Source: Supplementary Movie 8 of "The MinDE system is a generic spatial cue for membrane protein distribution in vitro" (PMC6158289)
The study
The authors rebuild the E. coli MinD/MinE system from purified proteins on flat supported lipid bilayers, without cells, and ask whether it affects other membrane-bound molecules. MinD is an ATPase that binds membrane when it carries ATP; MinE stimulates its ATPase activity and so its detachment. FtsA is a division protein that binds membrane through a C-terminal amphipathic helix and anchors FtsZ.

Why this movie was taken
To test full-length FtsA, after simpler model membrane proteins. The two panels show the two channels: left, EGFP-MinD (green; 1 µM MinD, 30% of it EGFP-labelled, with 1 µM unlabelled MinE); right, Cy5-labelled FtsA (magenta, 0.4 µM). Brighter signal means more labelled protein at the imaged membrane. No MinC or FtsZ is listed. ATP is added at t = 0 s to start the reaction. Confocal time-lapse; printed clock 0 to 2784 s, about 5.6 s per frame if evenly spaced. Scale bar 50 µm.

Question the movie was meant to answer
How are MinD and FtsA each distributed on the membrane over time after ATP is added, and is there any relation between the two?

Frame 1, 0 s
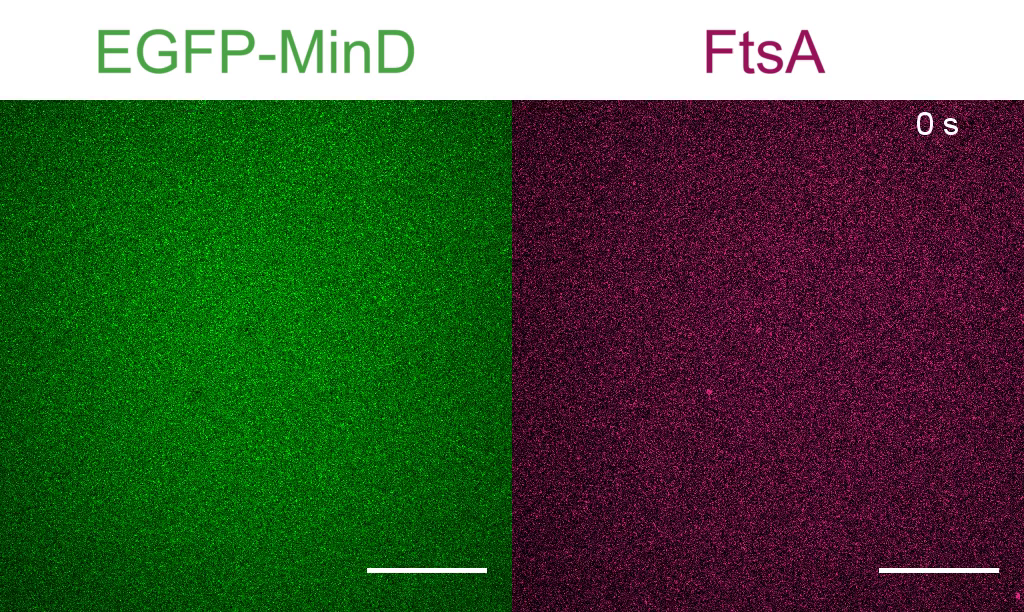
MinD and MinE are a self-organising pair that in E. coli sweeps from pole to pole and helps keep division at midcell. MinD dimerises when it binds ATP, inserts its amphipathic helices into the bilayer and recruits more MinD. MinE then binds this MinD, triggers ATP hydrolysis and releases it, and MinD must exchange nucleotide before rebinding. On flat bilayers this cycle is known to produce travelling waves. FtsA shares the membrane here but is not known to be a specific partner of MinD or MinE. With MinC and FtsZ absent, any patterning of FtsA that tracks MinD would therefore point to a less specific influence, such as competition for membrane or crowding. FtsA also binds ATP, so a uniform change after ATP addition could be its own response; a spatial relation to MinD would be more telling.

At time zero the system is still unpatterned. EGFP-MinD is even apart from noise and a broad dimming toward the edges, probably uneven illumination. This may already be a MinD carpet on the bilayer, although a uniform frame alone cannot separate bound MinD from MinD in solution. FtsA is similarly uniform but dim, with a few specks that are probably aggregates. Neither protein shows enriched or depleted zones, giving a baseline for both.

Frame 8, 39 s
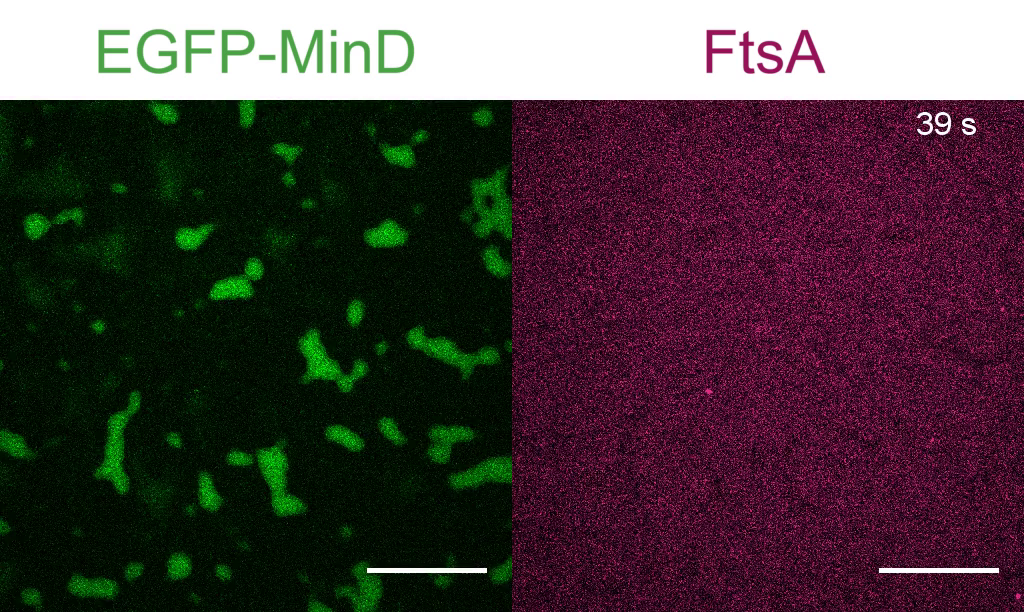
MinE-driven release now outpaces MinD binding, and the MinD carpet breaks up. Small MinD-poor holes open by about 5 to 11 s, multiply by 22 s, then widen and merge. By 39 s only sharp-edged islands remain, shrinking from their margins. MinE is not labelled, but this fits its known behaviour: it builds up on bound MinD, and once it locally passes a threshold, rapid rebinding to neighbouring MinD probably spreads detachment outward. Cleared areas fall far below the starting signal, so MinD mostly coated the bilayer at time zero. Faint diffuse MinD patches in cleared membrane are probably new binding, the start of the next cycle.

FtsA barely changes in total although MinD has left most of the membrane, so freeing membrane does not by itself draw in much FtsA within these seconds. FtsA does become patterned: beneath the surviving MinD islands it drops to about 10% below its surroundings by 39 s, seen as faint dark streaks that deepen as the islands shrink. This is a first sign that FtsA is sparse where MinD persists, as expected if dense MinD excludes or crowds it, although the cause is not shown.

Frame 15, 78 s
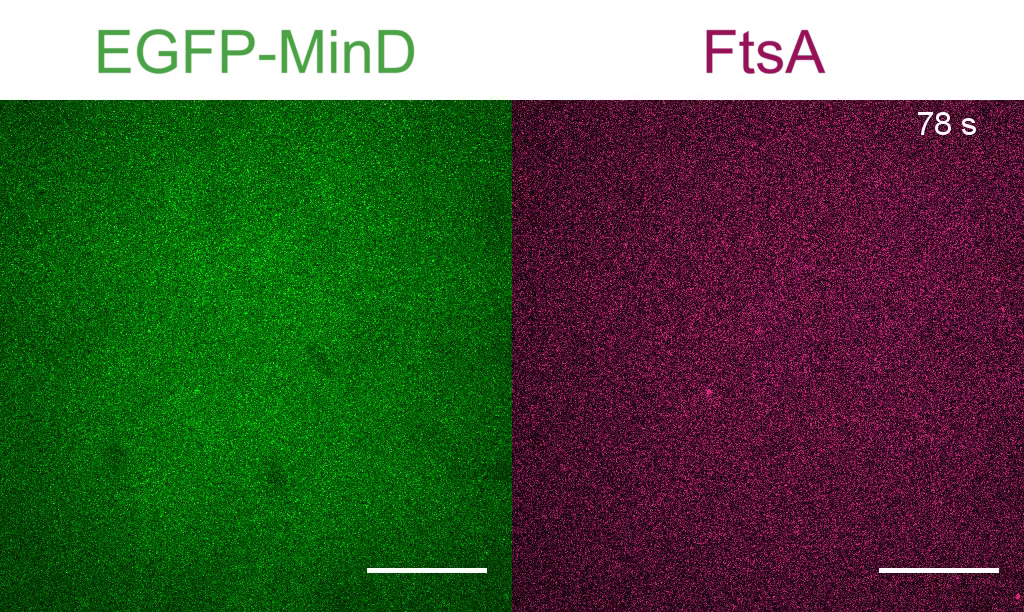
MinD rebinds and rebuilds its carpet, completing one roughly synchronous detach-and-rebind cycle in just over a minute. New MinD fills the cleared membrane as broad, soft-edged patches by 44 s that merge by about 55 s, confirming that the faint patches seen earlier were new binding. The diffuse edges suggest attachment from solution over wide areas, unlike the sharp fronts of detachment. Meanwhile the old islands keep shrinking inside MinD-poor rims, then become holes that refill last. MinE lingering where MinD has just left probably delays rebinding there. By 78 s only faint traces of the largest islands remain.

FtsA brightens slightly overall and stays mostly even, but its dark streaks mark the old MinD islands at about 12% below their surroundings at 44 to 50 s. They outlast the MinD: at 55 s these sites are already MinD-poor holes, yet FtsA there is still about 7% low, and it evens out only by about 78 s. FtsA therefore responds to MinD with a delay of tens of seconds, probably the time it needs to diffuse or bind back, so the two proteins need not be exact mirror images at any one moment.

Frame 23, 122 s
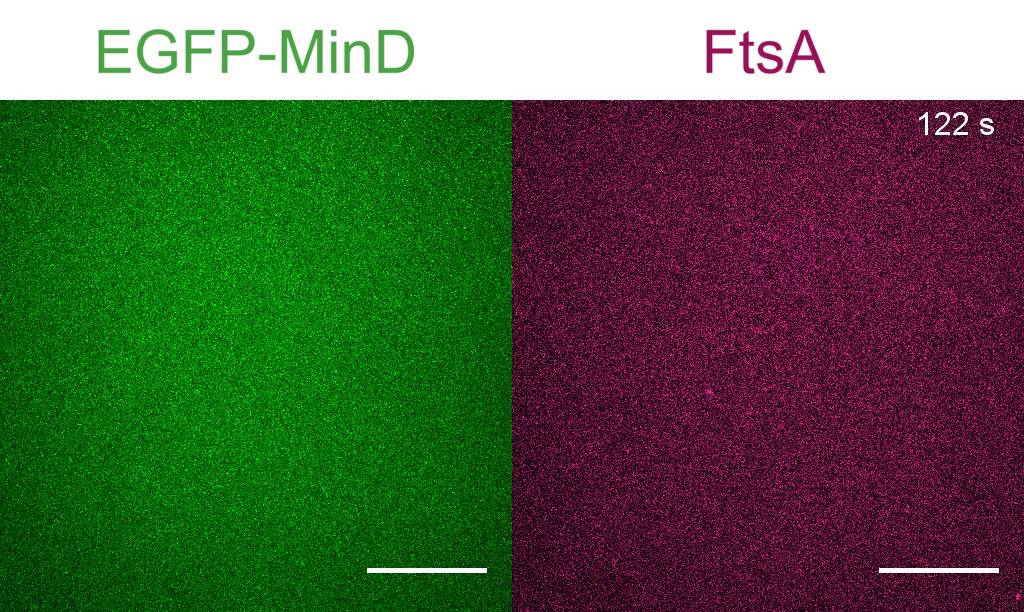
MinD now holds a continuous carpet instead of starting another detachment cycle at once. The last traces of the old islands fill in by about 83 to 94 s, so whatever delayed rebinding there, probably leftover MinE, has worn off. From then to 122 s, MinD stays even apart from the illumination falloff, with no new holes or fronts and no brightness change clearly beyond flicker. A steady carpet need not be an idle one: MinD may still be exchanging with solution while unlabelled MinE builds up toward the level that sets off collective release. The first carpet broke up within about 10 s of the clock's start, but it may have begun forming before imaging, so the two lifetimes cannot be compared directly.

FtsA also stays uniform, with no streaks left. This fits its faint patterning having depended on uneven MinD, but even MinD gives no contrast to test exclusion.

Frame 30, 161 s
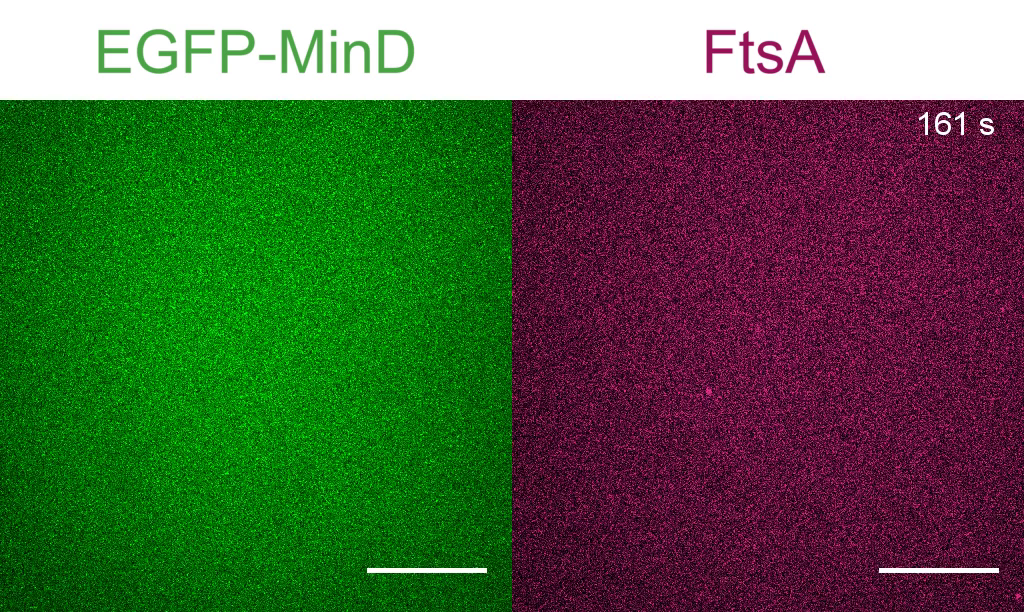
MinD keeps its continuous carpet, and neither protein visibly reorganises. The even coat has now lasted almost 70 s since the last islands filled in, about as long as the whole first detach-and-rebind cycle, so MinD is not clearing and refilling in quick succession. The first cycle may have been a start-up transient as ATP mixed in and MinD and MinE first loaded onto the membrane, or the opening beat of a slower oscillation with a long even pause. MinE is probably still below the density that sets off collective release, or binding and release are temporarily balanced; without labelled MinE the movie cannot separate these.

FtsA also stays even, with differences no larger than flicker between frames. One bright FtsA speck holds its position throughout, fitting an aggregate stuck to the bilayer rather than a response to MinD. With MinD this uniform, the interval cannot test whether MinD excludes FtsA; that needs new MinD fronts.

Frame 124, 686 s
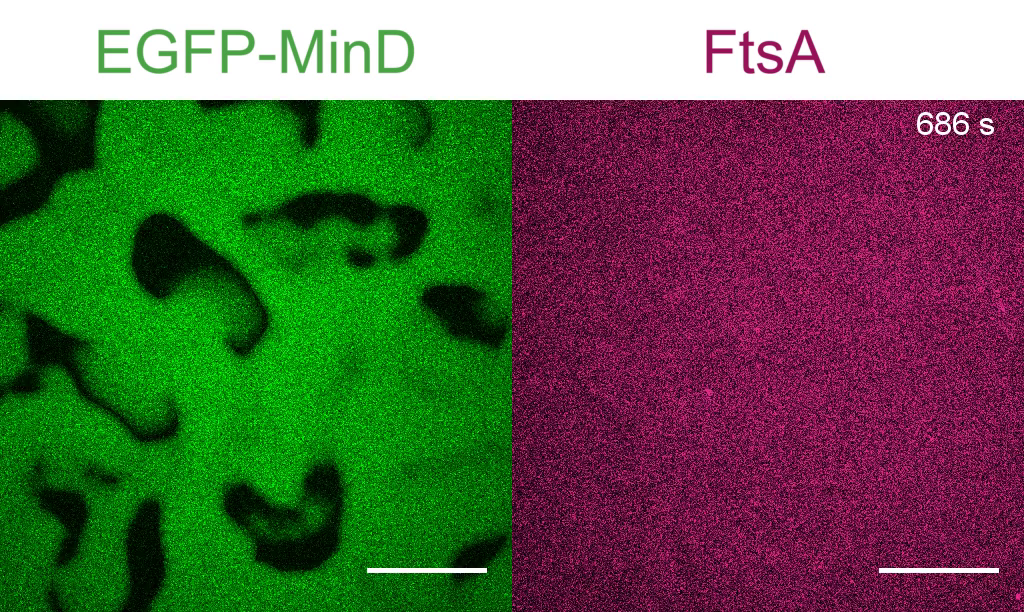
MinD and MinE now oscillate in recurrent waves. The long even pause ends near 190 s, when holes open, and by about 229 s MinD has left roughly half the membrane. MinD rebinds inside the holes while their sharp rims keep spreading, and the carpet is whole again by about 280 s. The same broad clearing peaks near 385 and 546 s and is under way again at 686 s, a cycle of roughly 160 s. The even pause is thus part of each beat, probably while MinE rebuilds on the carpet. Pauses grow less complete: the last MinD-poor patch near 620 s refills from its middle, leaving two arcs that move apart, so MinE concentrated at its edges probably seeds the next wave, while other holes open afresh.

FtsA is about 30% brighter overall than at 161 s, suggesting net binding. Near 234, 396 and 546 s it is also about 5% brighter in MinD-poor membrane than in the MinD-rich carpet, forming outlines and patches that follow the holes, which supports weak exclusion by MinD. It shows almost no excess in the freshly opened holes at 686 s, so FtsA probably needs time to move or bind there.

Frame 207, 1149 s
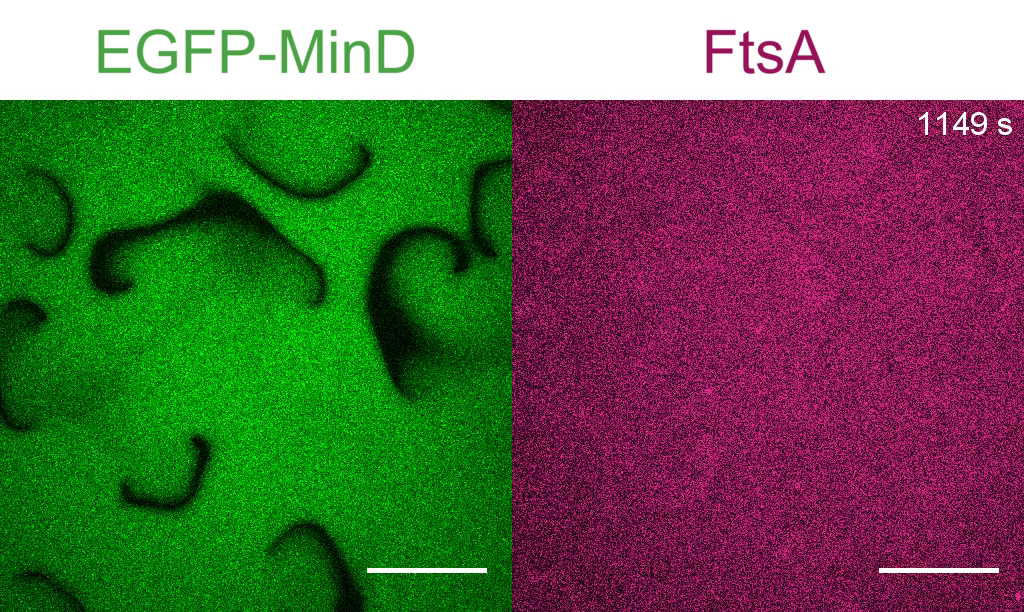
MinD and MinE have moved from shared clearings to organised travelling waves. The whole-field beat fades: broad clearings near 710, 870 and 1030 s leave about 33, 27 and 23% of the membrane MinD-poor, while fewer areas stay intact in between, and by 1149 s some bands are always on the move. These are narrow MinD-poor bands with curled free ends, running through a nearly continuous carpet. Each band moves with its convex, sharp side leading, at roughly 0.5 µm per second, a speed also measured for Min waves elsewhere (PMC9262947), while MinD rebinds softly behind it. Bands that meet around 1026 to 1048 s merge and the junctions refill instead of passing through each other, as expected if membrane just swept by MinE is briefly unable to release MinD again. By 1149 s several bands lie close to their 987 s positions, fitting a period of 150 to 160 s. The curled ends probably act as spiral tips that re-seed each wave.

FtsA forms faint lines that coincide with several MinD-poor bands between 987 and 1048 s and at 1149 s, about 2 to 3% brighter than in the carpet. This repeated match strengthens the case for exclusion by MinD, though most FtsA stays evenly spread.

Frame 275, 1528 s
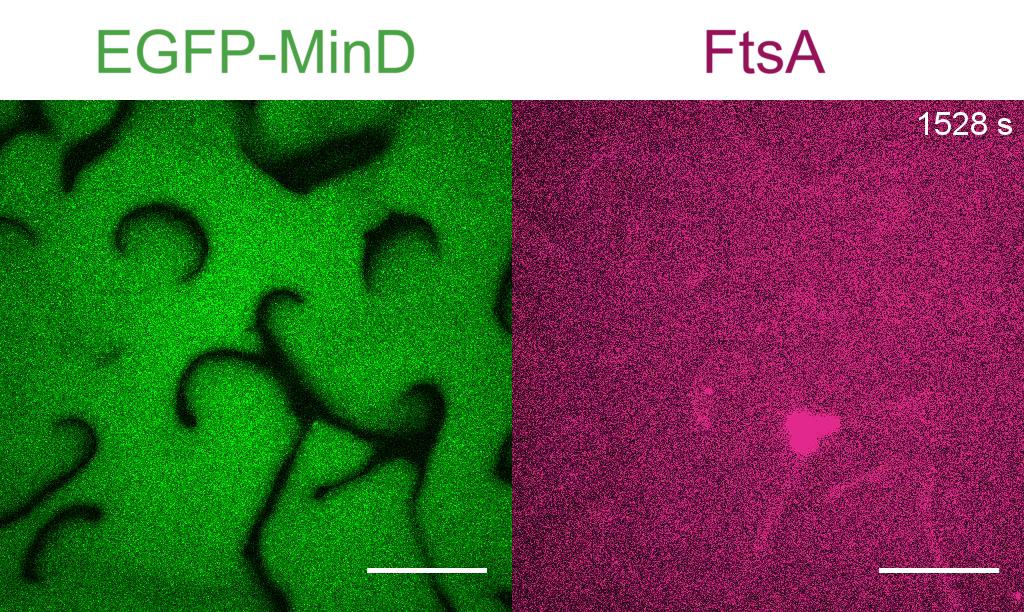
MinD and MinE sustain their waves rather than settling into a static pattern. The branched MinD-poor network near the lower scale bar at 1366 s clears and re-forms close to the same place by 1528 s, a period of 150 to 160 s for this structure. In between, bands sweep on and join, and curled tips lengthen into new fronts. This supports the idea that the tips re-seed the waves, while imperfect repeats elsewhere show the tips slowly rearranging.

FtsA continues to mirror MinD weakly. Its faint bright lines trace a curl at 1428 s and three thin MinD-poor branches at 1528 s. After a MinD front passes, FtsA takes some 15 to 20 s to reach its highest level, so it marks membrane that MinD left a little while ago better than gaps that have just opened wide. FtsA may be spreading in from the surrounding carpet or binding slowly.

A large FtsA clump builds up between about 1435 and 1460 s and then stays nearly in place, probably an aggregate settling on the bilayer. MinD still binds and leaves around it, but a MinD-poor band that had been smoothly curved bends where it meets the clump at about 1500 s, so the clump may hinder the wave locally.

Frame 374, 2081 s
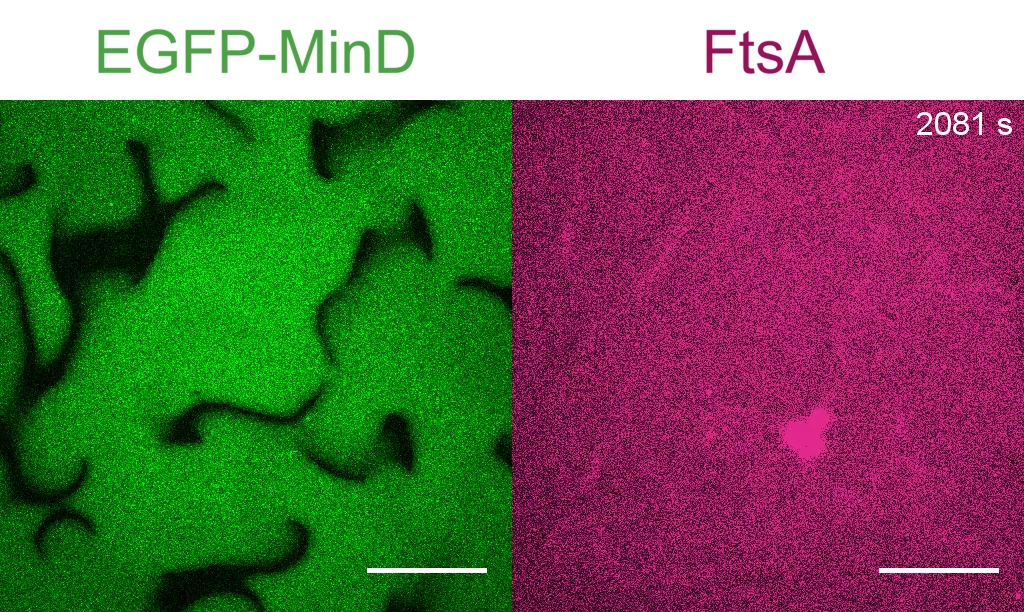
MinD and MinE keep cycling about half an hour into the reaction, so ATP still supports repeated binding and release. The wave layout has slowly changed: the branched network of 1528 s is gone, and short curled bands lie elsewhere. The bands of 1919 s nearly return by 2058 s, and the period has shortened to about 140 s. Within that cycle, MinD leaves a broad central area by 1941 s, then refills it from behind, leaving a narrow outward-moving band. This band meets another near 1980 s, the MinD trapped between them detaches, and the junction refills, as expected for refractory membrane.

FtsA lines match narrow MinD-poor bands at 1919, 1958 and 2058 s. The broad gap at 1941 s, open for only about 20 s, has FtsA along its edges but none extra in its middle. At 2081 s the FtsA line lies where the narrow band of 2058 s ran, not in the area that has just cleared beside it. FtsA thus seems to enter from the margins and to collect with time, rather than appearing as soon as MinD leaves. FtsA is also slightly brighter overall than at 1528 s, perhaps from continued slow binding, yet contrast stays at a few percent, so MinD displaces only a small fraction.

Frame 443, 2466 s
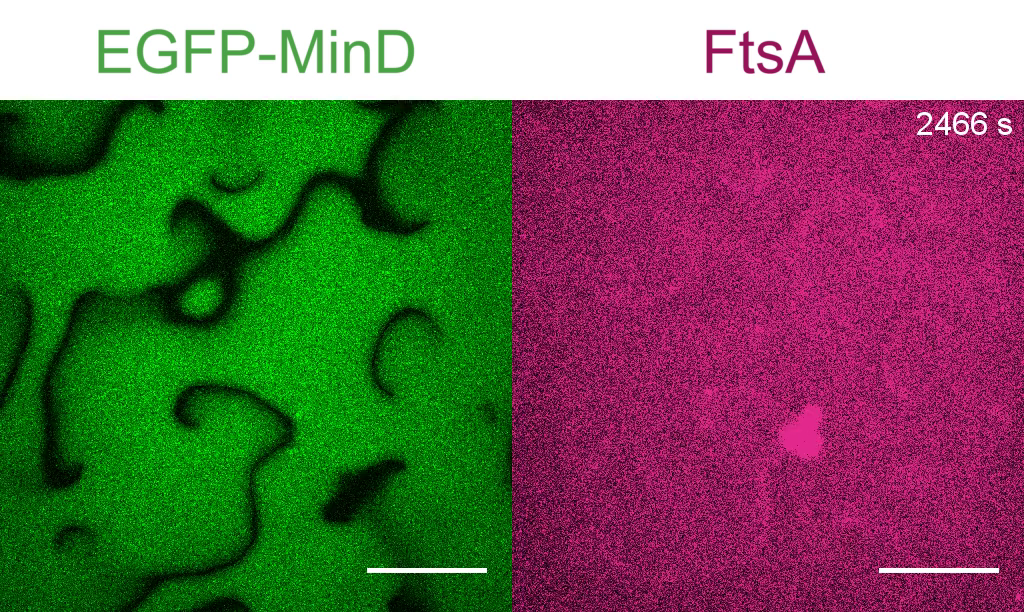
MinD and MinE now organise part of the carpet around a lasting spiral centre, next to the large FtsA clump. The hooked tip of one MinD-poor band turns counterclockwise through a full rotation: its tip curls under by 2365 s and around the inside by 2387 to 2404 s, its outer arm breaks away by 2427 s, and the hook seen at 2304 s is back by 2443 s. This directly supports earlier notes that curled tips re-seed the waves; MinE kept at the tip probably restarts release as MinD beside it recovers. The rotation takes about 140 s, the same as the period of the whole field, so the spiral and its surroundings keep pace. Elsewhere, two converging bands enclose a small MinD island by 2466 s.

FtsA still forms faint lines along narrow MinD-poor bands, including the hook and a neighbouring arc at 2343 s and the hook's trailing arm at 2466 s. The broad gap at 2365 s, which opened only some 20 s before, has no extra FtsA in its middle, as expected if FtsA fills in with a delay. FtsA exclusion remains repeatable but weak.

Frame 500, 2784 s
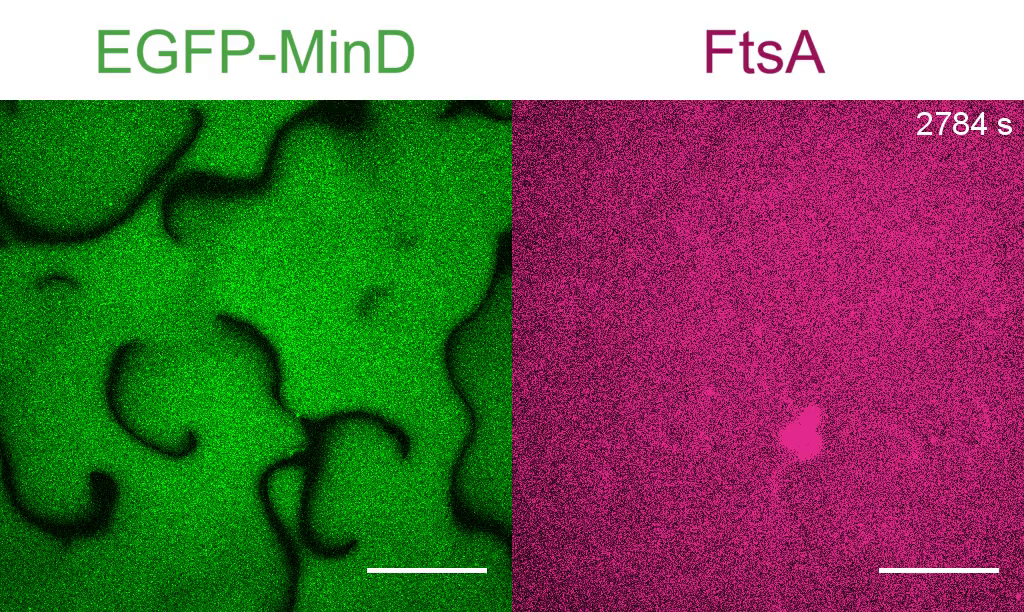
MinD and MinE still cycle near the end of the recording. The central spiral nearly regains its 2622 s form by 2761 s, again about 140 s per turn, but a band from above joins its arm. By 2784 s that junction has refilled, splitting the arm into two free ends. Refractory membrane thus rearranges the waves. The neighbouring small arc merges with other bands around 2683 to 2700 s and survives only as a faint trace.

MinD-poor bands again kink at the FtsA clump, and from 2722 to 2784 s a corner stays put there while the arms move, probably because the clump or a bilayer defect locally slows the wave.

FtsA forms a relatively clear line from 2683 to 2745 s in a narrow MinD-poor band that hardly moves, where it has had longer to gather. The broad gap at 2722 s has only just opened and shows no enrichment in its middle. Dwell time therefore matters as well as width: FtsA lags behind MinD, and a gap must persist before the excess shows. FtsA is thus weakly anticorrelated with MinD, consistent with exclusion, though most stays evenly spread.

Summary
MinD binds the bilayer with ATP, and MinE triggers its hydrolysis and release, so the pair repeatedly fills and clears the membrane. At 0 s MinD already coated it evenly. By 39 s collective release had left shrinking islands, and by about 94 s MinD had rebuilt a carpet that stayed even until about 190 s. Broad, roughly synchronous clearings followed near 229, 385, 546 and 710 s, then weakened, and by 1149 s had become narrow MinD-poor bands travelling at about 0.5 µm per second through a nearly continuous carpet. Bands merged and refilled where they met, as expected of refractory membrane. Curled tips re-seeded fronts; one completed a rotation between 2304 and 2443 s. The period shortened from about 160 s to about 140 s by roughly 1400 to 1700 s and then held, and cycling continued to 2784 s, so ATP still sufficed. FtsA about doubled in displayed brightness, fastest early, and stayed mostly even. Unlabelled MinE's role is inferred from other work.

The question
MinD's distribution is clear: an even carpet, one early clearing, then a long-lived oscillation that becomes waves. FtsA is mostly uniform but weakly and repeatedly anticorrelated with MinD. It was about 10% lower under the last MinD islands at 39 to 50 s, and about 5% higher in MinD-poor than MinD-rich membrane at 234, 396 and 546 s. Later it formed lines along narrow bands to the end of the movie. Averaged over many fronts, FtsA is lowest just before MinD leaves and highest about 20 s after; comparing FtsA with mirrored MinD positions removes the effect. Fluorescence bleed-through would give the opposite relation. This is consistent with exclusion by MinD. In the companion movies an FtsA membrane anchor fused to a fluorescent protein forms much clearer waves opposite to MinD, and another anchored protein stays even without MinD and MinE. Sharper FtsA patterns under MinDE waves have been reported in a cell-free expression mix (PMC9262947). No matching FtsA-only control is shown here, so the mechanism remains untested.

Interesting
FtsA lags MinD. Narrow gaps show extra FtsA within about 10 s, whereas wide gaps begin below average in their middle and gain an excess only after about 20 to 30 s. This explains why the fresh broad gaps at 686, 1941, 2365 and 2722 s looked unenriched. FtsA may diffuse in from the edges or bind slowly; its total did not rise clearly when much of the membrane was freed, which leans toward movement along the membrane. I am fairly sure of the delay, less of its cause. Purified FtsA can assemble into minirings on lipid (PMC5508204), and such assemblies might move slowly. Photobleaching recovery of FtsA would test this.

MinD-poor bands bend at the FtsA clump soon after it builds up between about 1435 and 1460 s, and hold a corner there from 2722 to 2784 s. The clump may hinder MinD or MinE, or may sit on a bilayer defect. Imaging a lipid dye, or adding inert beads, would test this.

Waves pass from broad clearings to spirals as the period shortens by about 10 to 15%. Tips may take over pacing, or changing membrane loading, including rising FtsA, may speed the cycle. This is one field, so labelled MinE, replicates and a run without FtsA would help.

